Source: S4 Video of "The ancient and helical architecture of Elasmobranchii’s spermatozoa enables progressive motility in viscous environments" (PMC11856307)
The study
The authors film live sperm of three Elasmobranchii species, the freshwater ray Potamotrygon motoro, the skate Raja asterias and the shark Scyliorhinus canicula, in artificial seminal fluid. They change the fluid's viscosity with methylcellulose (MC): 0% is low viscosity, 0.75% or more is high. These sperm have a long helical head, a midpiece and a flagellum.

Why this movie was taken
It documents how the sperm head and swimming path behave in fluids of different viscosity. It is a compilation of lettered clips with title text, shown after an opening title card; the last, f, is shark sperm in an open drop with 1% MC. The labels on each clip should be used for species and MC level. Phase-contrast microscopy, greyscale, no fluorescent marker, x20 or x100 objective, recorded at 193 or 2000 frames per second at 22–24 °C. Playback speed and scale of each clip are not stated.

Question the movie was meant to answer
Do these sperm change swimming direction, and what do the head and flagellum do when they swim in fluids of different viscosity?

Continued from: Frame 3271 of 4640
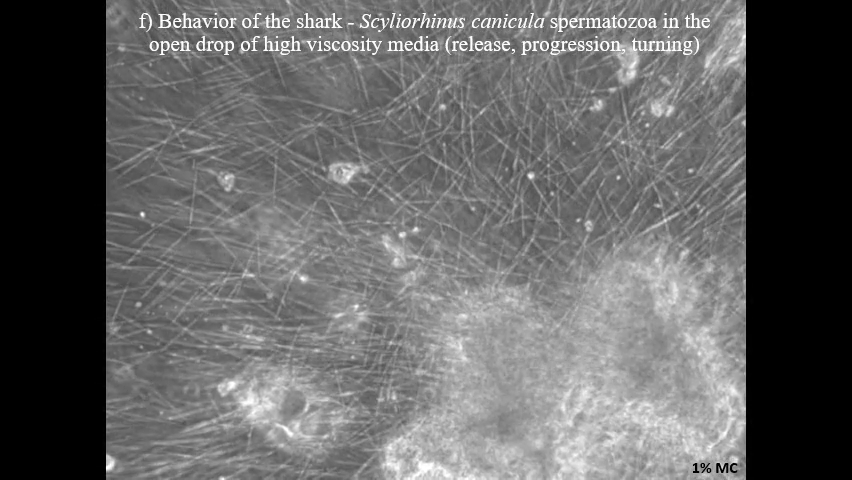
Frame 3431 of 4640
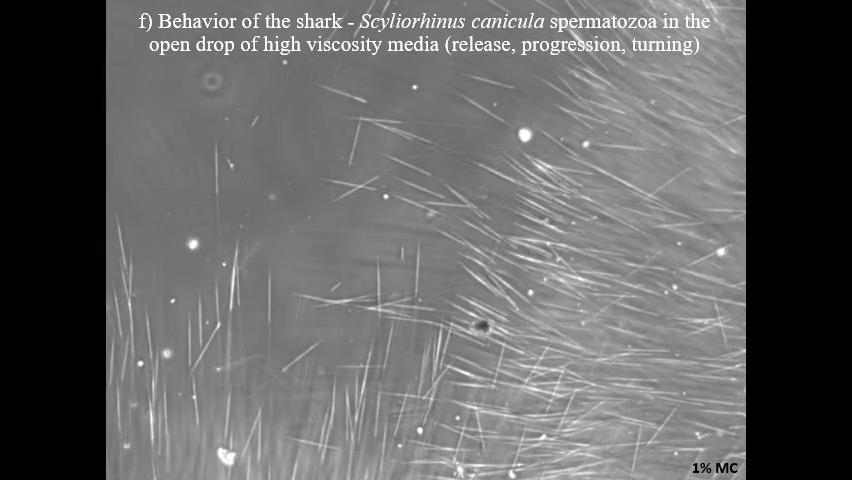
The shark sperm are now invading unoccupied fluid as an advancing front, the progression stage that follows release. The view slides outward from the masses, with landmarks carried across it, to the edge of the swarm a little less than one field away. Its aligned files are therefore probably the leading edge of the same outward release, although single cells cannot be traced back. The front starts short of a dark clump, reaches it and just passes it, while that clump and nearby round bodies keep their spacing. Bulk flow should carry them too, so the cells are swimming, with flagellar thrust driving long, straight bodies lengthwise through 1% MC.

A second stream, nearly perpendicular to the first, fills the neighbouring region, and the two interleave where they meet. Each stays largely aligned, probably by crowding or shared origin, whereas scattered leading cells, already ahead of the dense front, point more variably. Such overlap strengthens the alternative I raised earlier: cells lying across others may come from another stream rather than have turned.

Some cells meet at sharp angles, but these look like crossings, and no cell clearly folds or can be followed through a turn.

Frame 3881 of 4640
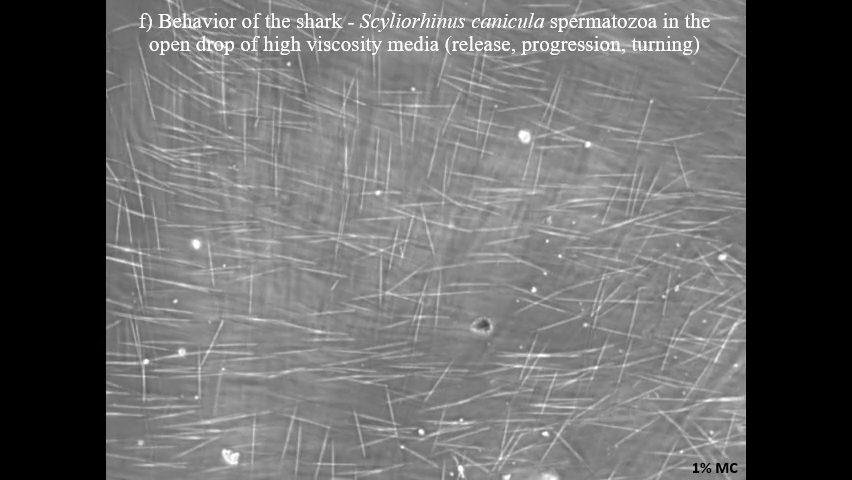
The two shark sperm streams are now passing through each other, and each largely keeps its own heading. The first front crosses the empty fluid and reaches the far side. The second, nearly perpendicular, advances into the region ahead of it, leaving fewer cells of its orientation where it entered. Their overlap becomes a lattice of straight cells, while the dark clump and round bodies barely shift, so the cells are swimming rather than being carried.

Two crowds of rods that strongly steered one another should merge into one alignment. These mostly do not, so contacts are probably weak or the cells pass at different depths in the drop. This weakens my emphasis on crowding: stream order may be mainly inherited from the release direction and kept by straight swimming.

Behind the dense front, cells thin out and their angles vary more, especially on the side it came from. Some may have turned, but a few V-shapes could be crossings, and no individual turn can be followed.

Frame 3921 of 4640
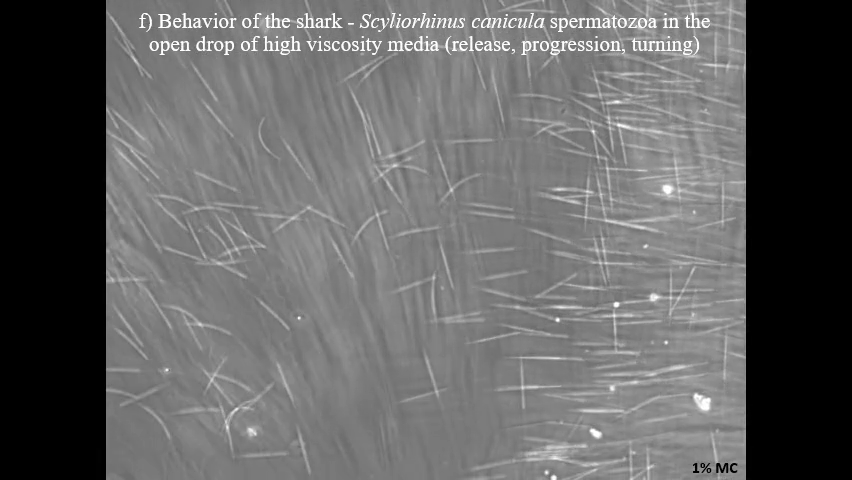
The leading shark sperm are entering a sparser region where curved cells become common. The view has shifted ahead of the first front: cells, round bodies and clump all move together, so this displacement is not swimming. Sperm of the first stream thin out there. Among them lie several smooth arcs and one hooked body, whereas cells in the dense front behind remain mostly straight. Flagellar thrust against drag could bend a long head this way, steering a cell onto a new course. The arcs hold nearly the same shape over these few views, though, so no bend is seen forming and no turn completing; some V-shapes still look like cells crossing.

Behind the sharp cells, blurred strands form a broad fan whose angle shifts gradually across the field. These are probably sperm at another depth, which strengthens the idea that the streams cross partly because they swim in different layers. Their fan may follow the release direction or the drop's edge, neither of which is visible here.

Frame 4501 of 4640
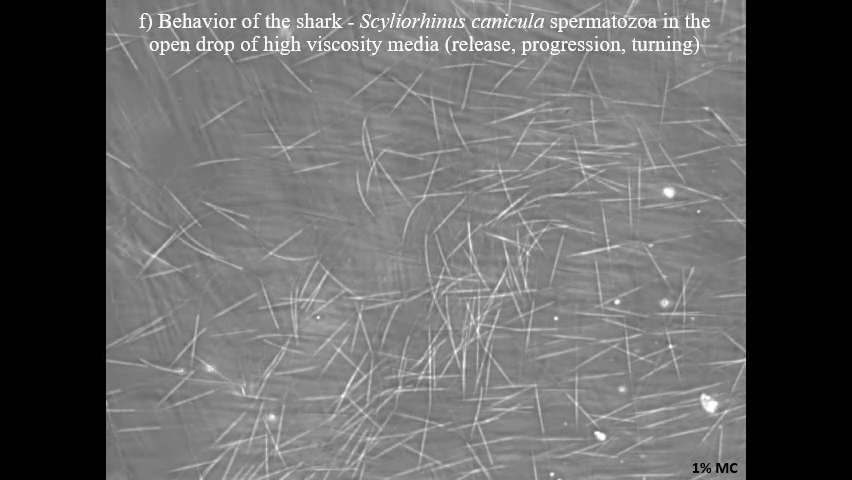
The shark sperm are now turning as a group, the closest this clip comes to showing the last stage its caption names. The first stream keeps advancing into the sparse region, and its orientation also replaces the blurred fan at another depth. Round bodies and clumps hardly shift, so the cells are swimming. Near one edge of the stream, several neighbouring cells bow into nested arcs, their leading parts bending away from the old course first. Where the arcs were, straight oblique cells soon lie side by side. This oblique band then extends across the stream and steepens until many cells lie nearly perpendicular to their neighbours.

Because the arcs come first and the angle changes progressively, many cells probably turned there by bending and then straightened onto the new course; cells arriving from another depth could add to this. My view that stream order persists mainly through straight swimming therefore needs limiting.

Parallel groups suggest that neighbours partly align one another, while some cells meet in star-like knots, perhaps by brief adhesion or crossing. Crowding in the band prevents following any one cell with confidence from first bend to final course.

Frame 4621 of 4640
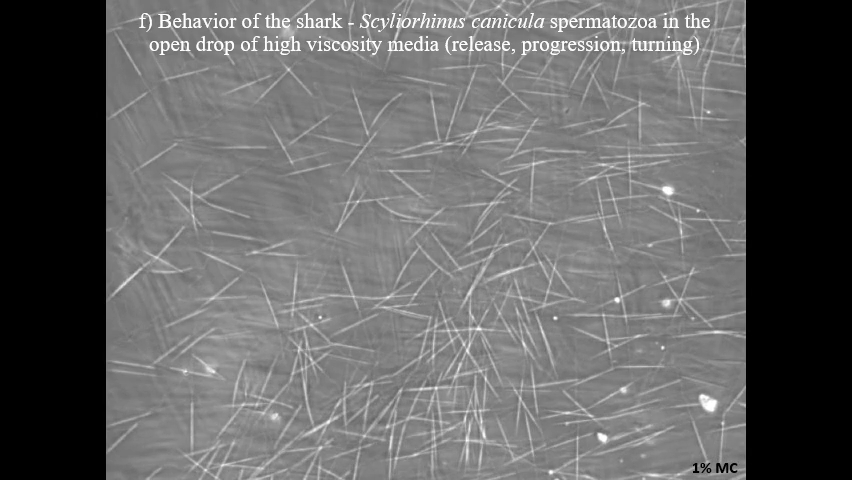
The shark sperm are passing from a compact turning band to dispersed courses, still swimming in 1% MC. The nearly perpendicular cells slide along their new axis and the band loosens, while round bodies and the large clump stay put, so this heading is being used for travel rather than marking cells knocked askew.

An individual turn can now be followed in the sparse region outside the band. One cell, at first only slightly curved, bends its leading end aside; the rest of the body follows around the arc, and the cell ends almost perpendicular to its old course and straighter again. The bend starts before the cell reaches a neighbour in focus, so contact need not trigger it, although it later crosses other cells and may change depth. Bending, following the bend and relaxing is what flexion steering of an elastic body should look like. Other arcs nearby become fewer, probably as bent cells straighten or leave focus.

One star-like knot holds almost the same place as cells around it change, favouring a sticky spot or brief adhesion there over chance crossing.

Shark sperm thus turn with gentle, temporary bends. Flagellar waves and rotation are unresolved here, so whether thrust buckles the head remains unproven.

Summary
Elasmobranch sperm push a long helical head through fluid with a beating flagellum, at a scale where drag dominates. Times are frame numbers because playback speeds are not stated. In 2% MC, ray sperm advanced head first and reoriented gradually (241–841). Bent ray and skate heads followed curved paths, while shark heads in 1% MC bowed gently (901–1191). One nearly straight ray head then bent, turned and straightened (1191–1451), as expected of an elastic body loaded by thrust and drag. Without MC, a lone ray sperm wound its flagellum along its head, which arched and sprang straight on a new axis with little advance (1481–1721). Another in 2% MC backed up twice with its head nearly straight, then resumed forward swimming (1741–2331). Shark sperm left dense masses in ordered files (2361–2941), probably aligned by crowding and a shared release direction. They dispersed, and streams crossed (3271–3921). Later, neighbouring cells bowed into arcs, an oblique band formed and loosened, and one isolated cell turned by bending and largely straightening (3921–4621).

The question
Partly answered. Ray sperm clearly change direction and reverse in 2% MC, and skate sperm turn with coiled heads. The best ray head-bending turn is at 1191–1451, though a neighbour crossed it. Reversal at 1741–2321 occurs with the head nearly straight while the flagellum packs into folds, so head buckling does not explain it. In 2% MC the flagellum makes sharp bends that slip little. Shark turning in 1% MC is seen in one traceable cell (4501–4621) and inferred for the band. Viscosity's effect is not isolated: only one 0% cell appears (1481–1721), it also bends, apparently through its own flagellum, and species, density and MC differ between clips. Wave direction and thrust-driven buckling remain unproven.

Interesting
1. The retreating ray's head backs into flagellar bends that hold their place, packing them into folds that later unroll (1741–2321). This could be a switch in wave direction or beat mode, possibly calcium-controlled. The reversal is certain; the mechanism is a guess. Trace waves at 2000 frames per second with calcium imaging or calcium chelation.

2. The ray head's helical crests shift relative to its base in slower forward swimming but travel with the base in both retreats (1741–2331). The head thus seems to rotate going forward and to be pulled straight back. Confidence is moderate for the difference and low for forward slip, because identical crests can be confused between views. Track crests and a bead on the head in three dimensions, comparing MC with a Newtonian thickener of matched viscosity.

3. Shark streams pass through each other, yet nested arcs and then a coherent turning band appear (3431–4501). Depth layers may explain the crossing, and contact, flow or a boundary the band. Confidence in collective turning is moderate and in its cause low. Track labelled sperm in three dimensions at several densities and distances from the drop edge.

